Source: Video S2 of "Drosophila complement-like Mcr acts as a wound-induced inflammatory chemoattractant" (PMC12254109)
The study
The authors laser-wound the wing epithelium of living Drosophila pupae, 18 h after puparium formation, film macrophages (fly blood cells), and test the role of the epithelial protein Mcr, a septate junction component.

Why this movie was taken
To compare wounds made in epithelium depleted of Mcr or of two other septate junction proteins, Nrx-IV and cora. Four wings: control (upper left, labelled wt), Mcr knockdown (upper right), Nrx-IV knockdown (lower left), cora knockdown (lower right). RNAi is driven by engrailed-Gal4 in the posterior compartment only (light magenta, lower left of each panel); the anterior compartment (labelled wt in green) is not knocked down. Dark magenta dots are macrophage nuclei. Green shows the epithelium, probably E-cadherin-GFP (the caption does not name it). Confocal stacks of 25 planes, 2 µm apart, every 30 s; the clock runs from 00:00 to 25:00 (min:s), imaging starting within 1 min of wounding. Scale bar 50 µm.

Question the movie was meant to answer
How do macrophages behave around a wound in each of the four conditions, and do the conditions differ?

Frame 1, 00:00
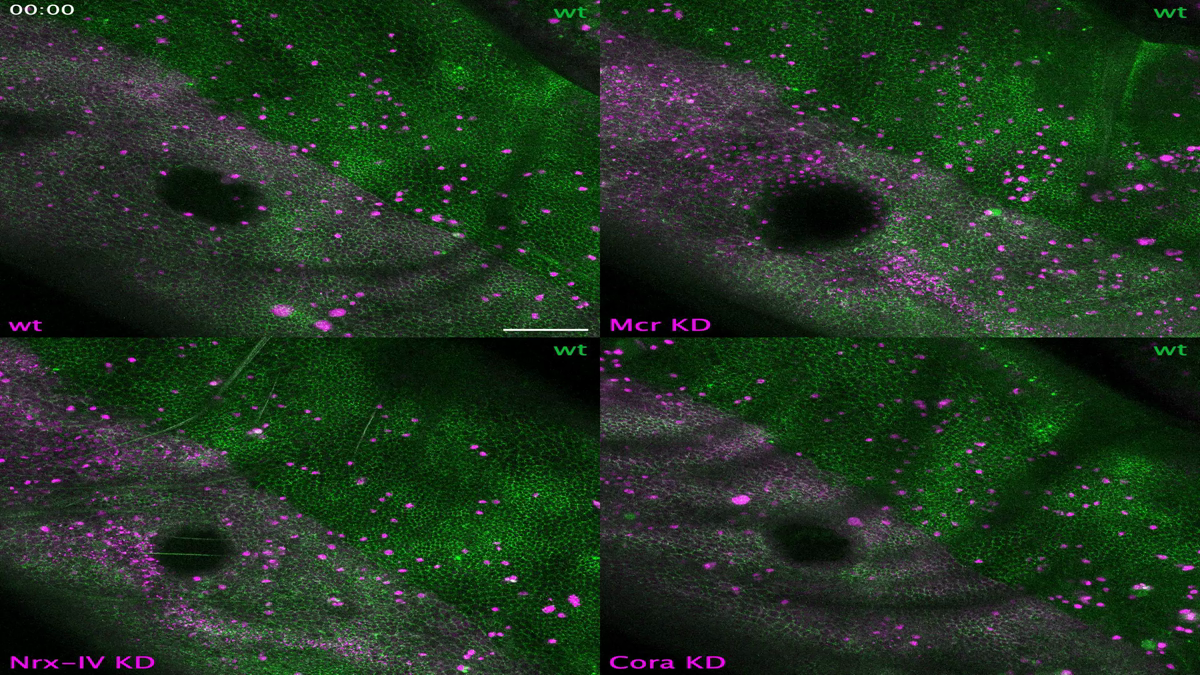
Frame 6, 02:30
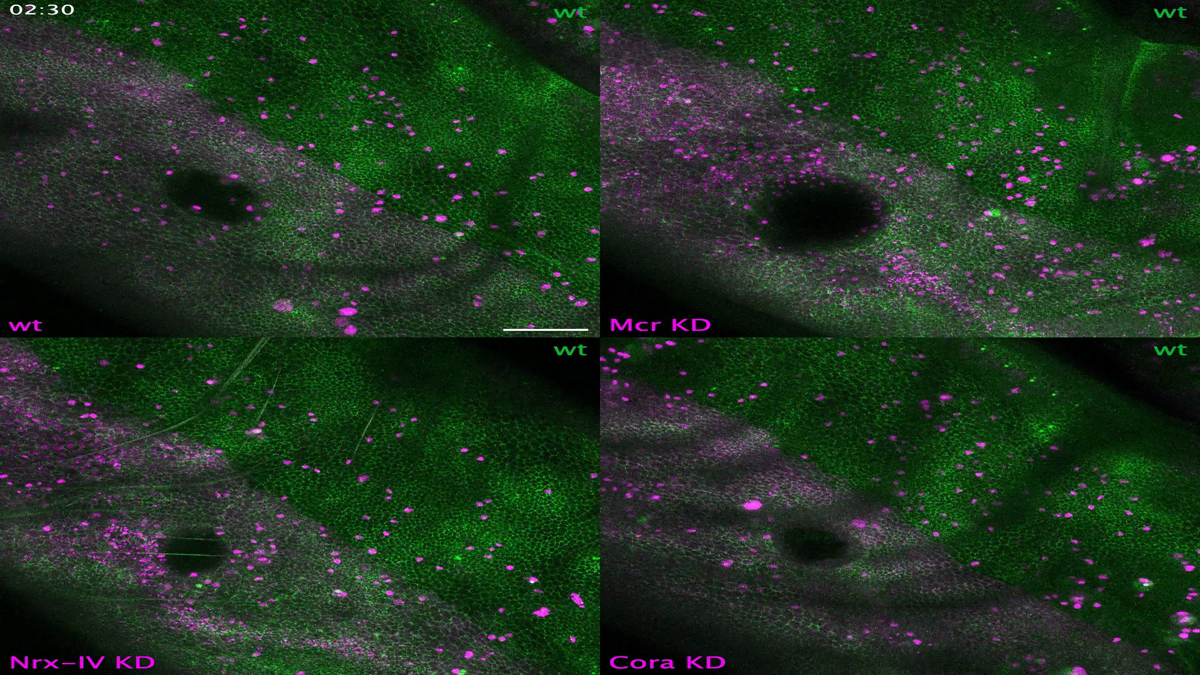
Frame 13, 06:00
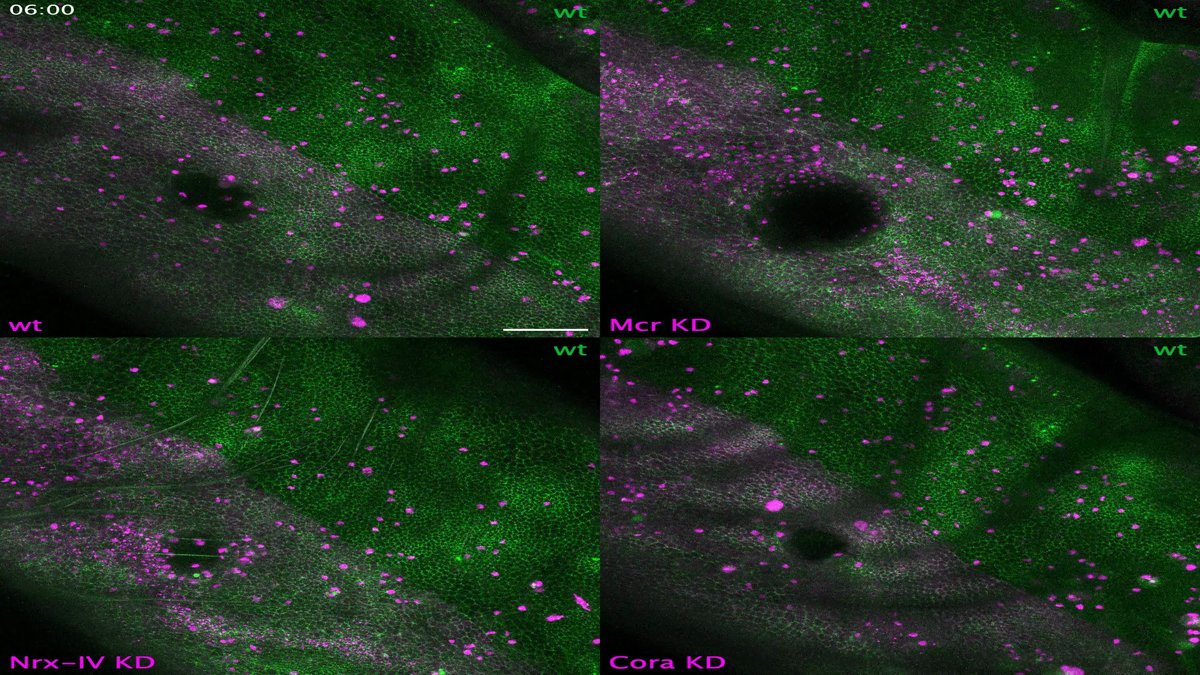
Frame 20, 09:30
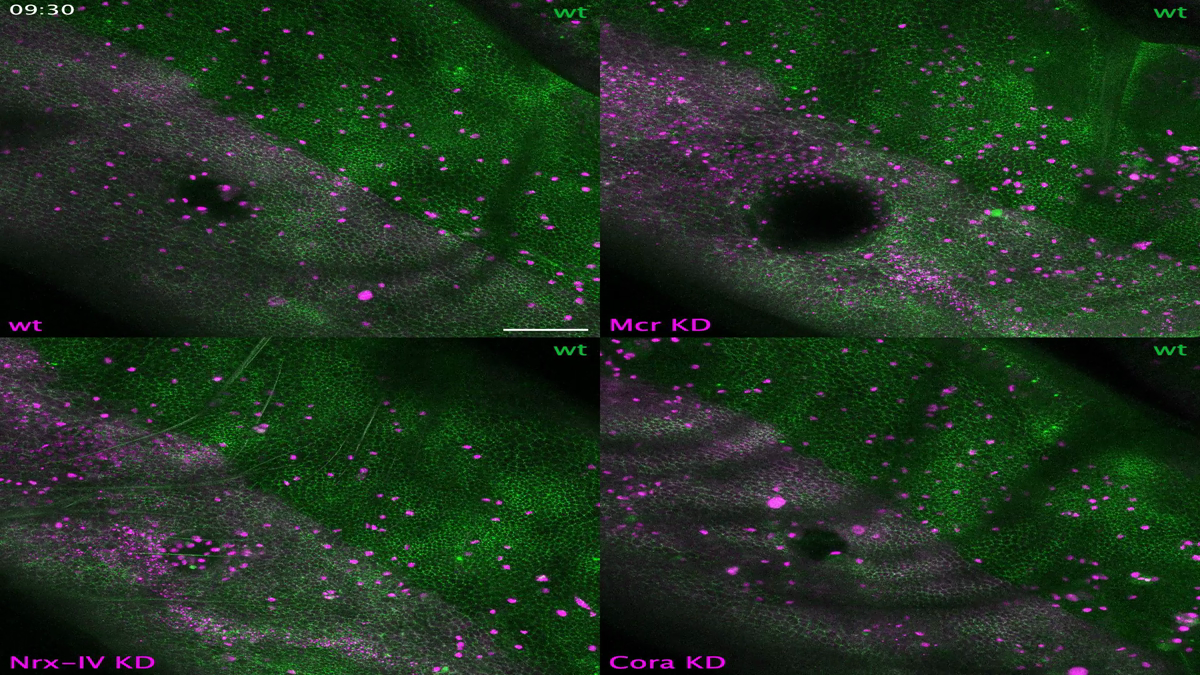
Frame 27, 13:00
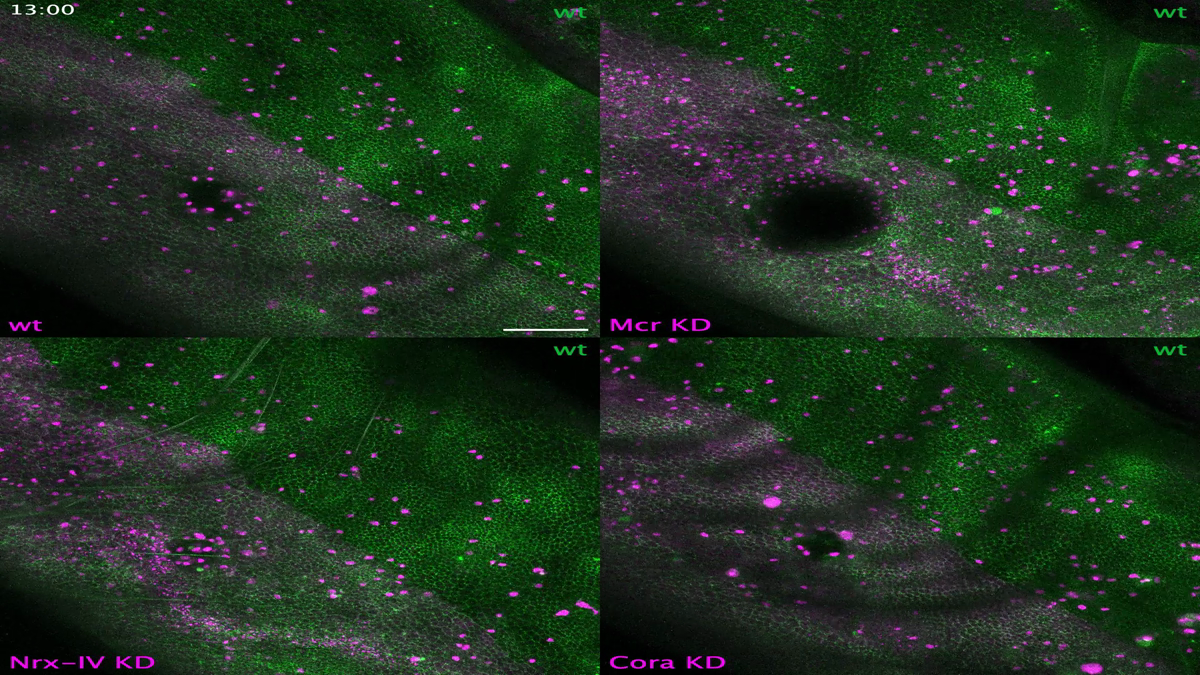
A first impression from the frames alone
The Mcr-depleted epithelium does not close its gap at all, while all three other wings contract theirs. The Mcr gap keeps its outline from 00:00 to 25:00. The control gap narrows, and the Nrx-IV and Cora gaps nearly close. The background asks only about macrophages, so a failed epithelial response is a separate phenotype. Cora and Nrx-IV wings close with their septate junction proteins depleted, so junction loss alone does not predict it. Mcr might be needed for edge cells to sense damage or assemble a contractile edge, and one defective wound-edge state could then explain both failed closure and failed attraction. The Mcr wound is also the largest, but the notes record that a second, size-matched pair shows the same contrast. Deeper laser damage or a stiffer tissue state remains possible.

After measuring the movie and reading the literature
Wounds lacking Mcr protein stay wide open
In both measured fly wings, a laser wound made wholly inside skin depleted of the protein Mcr ended 20 to 25 minutes later no smaller than it began while control wounds shrank by half or more, but a wound only half lacking Mcr did shrink, so the cause is untested.

Tests that would settle the cause (matched laser dose, depth sections, a second RNAi line, edge-cell myosin or calcium) cannot be run on these movies, and the two available tests of an edge-cell defect came out against it. What follows is therefore an observation with an open cause.

A holed pupal wing epithelium normally moves in within minutes. Here it does so in the control (to 28% of starting area) and in the one Nrx-IV and one Cora wing (below detection), but the Mcr gap ends at 114%. The cell pattern 60 um from the centre moved inward 4.8 um in control and not at all in Mcr (+0.2), so this is not a shadow over closing tissue.

It repeats in the only other independent full Mcr wound, making 2 of 2. In Video S1, a pair matched within about 6% in diameter, the Mcr gap widened, then fell about 20%, ending at 104% against 45% in control; its tissue did move inward, by 3.4 um against 9.4. Video S3 shows the main movie's wings again. Hand-drawn outlines in Fig 1E and Fig 4E look the same by eye, though in Fig 4E the wild-type wound of the Mcr wing also shrinks only slightly.

Against a defect of the edge cells, the half-Mcr wound of Video S4 contracts: the depleted edge advanced 13.7 um and the wild-type edge 14.8 um, roughly 12 and 17 after drift. The Mcr mutant embryo shown also has a shrinking wound. So depleted epithelium can move, whether actively or pulled. Wound severity is a serious rival: both non-contracting gaps are darker than their controls and spots at the S2 Mcr rim are immobile. But the S4 gaps, also fairly dark, contract, and display scaling is unknown.

The source paper draws the outlines without measuring or discussing closure. It uses Nrx-IV and cora to argue that altered epithelial structure and function do not explain the recruitment loss. In this movie those two wings differ from the Mcr wing in closure as well, so they do not control for it. This does not refute the chemoattractant claim, which also rests on ectopic Mcr without a wound.

The nearest paper opened reports slow late dorsal closure in Mcr, cora and Nrx-IV mutants alike. Four searches found no Mcr wound-closure defect. What is left as new is the Mcr-only pattern, in two measured wings.

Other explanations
1. Deeper or harsher laser damage, or a hole through both wing layers: about 35%. For: both non-contracting gaps are much darker than their controls (3-4 vs 17-26 in S2; 4-8 vs 23-30 in S1); immobile spots at the S2 rim; early widening in S1. Against: the S4 gaps are fairly dark too (about 10 and 12 at the start) and contract; panel display scaling is unknown; the look recurs in Fig 1E and 4E.
2. Pre-existing tissue state (crowding, debris, blistering, altered tension) in these wings: about 15%. The posterior tissue is full of small magenta bodies in Mcr, but also in Nrx-IV, which closes.
3. Size alone: about 5%. The S1 pair is matched and the 68 um half wound contracts; but the S2 Mcr wound is the largest of four.
4. Macrophages failing to arrive, as the cause: about 5%. The S2 control gap falls from 2799 to 2248 um2 by 2.5 min, before most macrophages arrive.
5. RNAi off-target: untestable here; the genotype table names one uas-Mcr RNAi.

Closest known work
Nearest: PMC9553006 (opened): Mcr, cora and Nrx-IV mutant embryos are slow in late dorsal closure, with mild actomyosin edge defects; early closure and tension normal. Same: Mcr needed to close an epithelial gap. Different: development not wounding, all three genes alike, late phase only.
PMC12254109 (source, opened): same wings, outlines drawn, area neither plotted nor discussed.
PMC11449448 (opened): pupal wing wounds; calcium, JNK and macrophage signals alter repair; large wounds (700-1100 um2) reach 20% of size in 50 min. Same tissue; other genes and much smaller wounds.
PMC9616804 (opening of abstract only): Piezo brakes wound closure and affects inflammation in Drosophila.
Left as new: a lack of early wound convergence in Mcr but not Nrx-IV or cora wings, in 2 measured Mcr wings and one each of the others.

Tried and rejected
Repeated frames: rejected, distant spots move. Static shadow over closing tissue: rejected for S2, tissue does not converge. S3 as replicate: rejected, same wings. Size as sole cause: not supported. First patch tracking failed on a library argument and was rerun. Main panels are squeezed vertically; areas were corrected and agree with S3. Not done: measuring hand-drawn outlines in Figs 1E, 3D and 4E. S1 areas carry extra error: macrophages cover the control gap late and the left Mcr contour includes a dim fringe.

